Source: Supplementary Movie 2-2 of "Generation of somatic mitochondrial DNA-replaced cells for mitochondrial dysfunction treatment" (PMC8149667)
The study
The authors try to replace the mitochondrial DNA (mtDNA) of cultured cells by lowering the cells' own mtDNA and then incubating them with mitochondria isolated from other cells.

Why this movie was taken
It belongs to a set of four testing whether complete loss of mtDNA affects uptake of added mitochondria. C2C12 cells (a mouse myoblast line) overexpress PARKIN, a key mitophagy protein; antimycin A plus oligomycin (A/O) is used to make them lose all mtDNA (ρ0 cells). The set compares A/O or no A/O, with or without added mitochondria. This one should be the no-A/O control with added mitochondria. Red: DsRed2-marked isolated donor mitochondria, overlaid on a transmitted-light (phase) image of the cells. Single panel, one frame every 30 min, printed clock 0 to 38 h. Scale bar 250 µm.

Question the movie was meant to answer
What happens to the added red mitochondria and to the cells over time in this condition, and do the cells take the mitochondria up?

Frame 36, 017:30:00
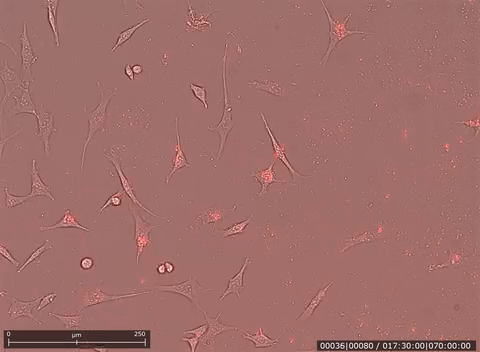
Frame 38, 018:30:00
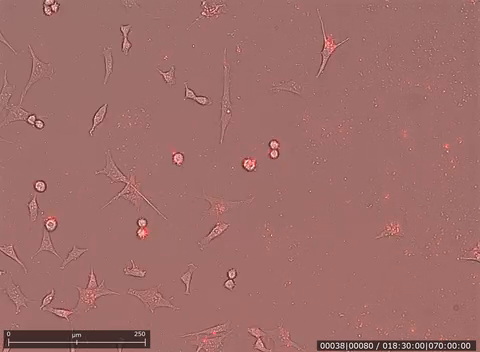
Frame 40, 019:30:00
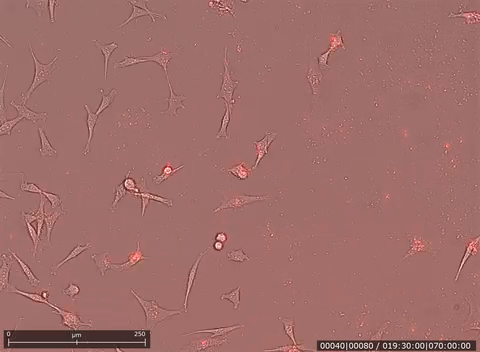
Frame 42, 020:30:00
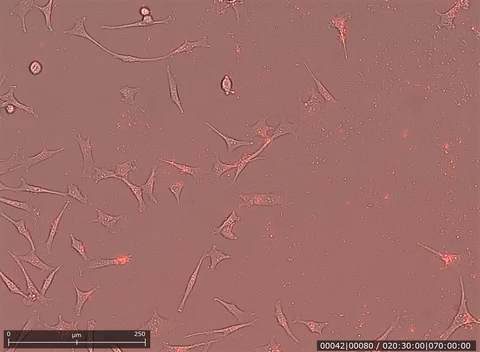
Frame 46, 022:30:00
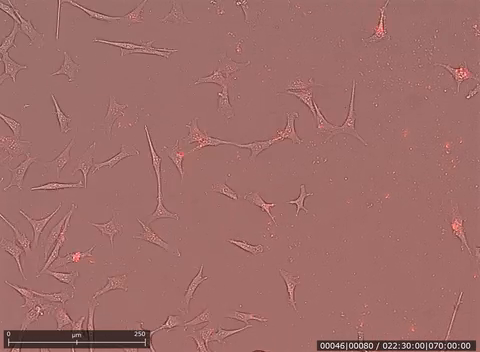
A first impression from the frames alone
Donor material is often inherited by mainly one daughter. At 18:30 nearly all the clump lies on one half of the doublet, and similar lopsided pairs appear at 19:30 and 30:30, while the pairs at 24:30-25:30 and 29:00-30:30 share their load. One aggregate cannot be split, but a dispersed load was also unequal at 22:30, so packing does not explain every case. Inference: one-sided surface attachment before rounding, biased endolysosome position or chance could act. For mtDNA replacement this would give a mosaic population whose mean dose hides a few highly loaded cells.

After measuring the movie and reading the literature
Donor mitochondria sometimes go mostly to one daughter
In one movie of muscle-precursor cells carrying added red mitochondria, 7 of 17 measured divisions left at least 80% of the red in one daughter cell and 5 of 17 shared it nearly evenly; two of the lopsided divisions were the same clump passing whole.

Two tests that the mechanism needs cannot be run here: surface against internal red (z-stacks, membrane dye) and a random-sharing test with the true particle number. The effect also could not be repeated in any of the 5 other movies opened. What follows is one movie, 17 divisions.

I found rounded pairs throughout the movie and used the no-mitochondria movie as null: 127 pairs gave essentially zero red, loaded pairs here about 1,000-7,100. Because pairs are only 8-10 pixels apart in compressed video, I relied on separated daughters. The richer daughter held at least 0.80 of the red in 7 of 17 divisions, 0.65-0.79 in 5 and less in 5. Of the seven, one is ambiguous, one borderline and two are the same clump, so five divisions from four loads are clear. The reader's named times hold. Repeat error is 0.11, two divisions changed strongly between frames, and daughter totals ranged 0.26-2.4 times the doublet.

The most telling case is the lower-left aggregate. It lies on bare dish for 12 frames, meets a dividing cell at f14 and is followed to f61. Three divisions pass with it left in one piece, and its red does not halve at f38 or f60. Its identity is least sure at f18, when two loaded cells meet, and at f46-52 it lies between cells and may change carrier. A single object held at the surface or trailing edge fits, but location is untested.

For the other loads, the cause stays open. The spread of shares equals about three equal units, with an interval up to 8.6 for nine strong loads outside this lineage. Outside it, 5 of 15 divisions reached 0.80; without the ambiguous and borderline cases, 3 of 13. About ten equal particles sharing at random could still give that (probability about 0.13); twenty fit poorly (about 0.01). Mothers showed 3-31 bright red maxima, and neither spread, compactness nor load predicted the split. One dispersed load went to one daughter at f44-46, but its two frames disagree. Active sorting is neither needed nor excluded.

Of the source paper I read text passages, the supplement text and Fig. 4, whose panel 4i shows this experiment. Nothing concerns daughters; large surface aggregates are described in untreated fibroblasts. The nearest paper opened shows uneven lysosome inheritance in a subset of divisions. What is new is only the cargo. The practical point is modest: in this movie red per cell was not a uniform dose, and a bright cell may carry one undivided clump.

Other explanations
1. Independent random sharing of about 10 or more equal particles: about 20%. With noise added, 10 units give a share >=0.8 in 10% of divisions and 20 units in 3.6%. Outside the clump lineage I saw 5 of 15. Dropping the ambiguous and the borderline case leaves 3 of 13, which 10 units would give with probability about 0.13 and 20 units about 0.01 (my arithmetic from a check rates). So about 10 units are NOT excluded; 20 fit poorly.
2. Active or polarised segregation of endolysosomes: about 8%. For: dispersed load at f44-46 and the upper cell at f39. Against: 5 of 17 shared nearly evenly; no endosome, centrosome or polarity marker.
3. Artefact (overlay, saturation, chroma blocks, box placement): under 5% for the strong cases, likely for weak or doublet-only ratios.
4. Wrong sister or uptake after division: possible in single cases (f46, f63) at 30-min steps; not for f38-39 or f39-41, where both daughters are followed.

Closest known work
Nearest opened: PMC8836802 (passages). Human neural stem cells inherit lysosomes unevenly in a subset of divisions (31 asymmetric, 124 symmetric in one set). Same mixed pattern; differs in being endogenous lysosomes with fate readout.
PMC4190914 (passages): internalisation of isolated DsRed2 mitochondria, time-lapse, positive cells gone within a week; no daughter sharing in the passages read.
PMC12829991 (passages): variance-based partition test against binomial in colon cells, with a cytoplasmic dye.
PMC8149667 (source, passages): surface aggregates in fibroblasts, no division analysis.
PMC8781846, PMC12807857, PMC12706016: seen only as abstracts (nanoparticle traffic through telophase bridges; unequal inheritance of own mitochondria).
Left as new: only the example of added isolated mitochondria, including one aggregate passed whole. From memory and unchecked: reports of uneven inheritance of nanoparticle-loaded endosomes; my searches did not retrieve them.

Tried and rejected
Doublet-stage ratios as main measure: rejected (chroma blur). Mother spread, compactness and load as predictors: no clear relation. First clump track jumped at about f19; redone from f36 both ways. Drug-treated movie: too few divisions. Fibroblast movie: dividing pairs mostly unloaded. Per-division binomial test with true particle number: not possible at this resolution. A first draft called the 19:30 pair a reader error; withdrawn, because the upper cell's daughters at f40 are 0.92.

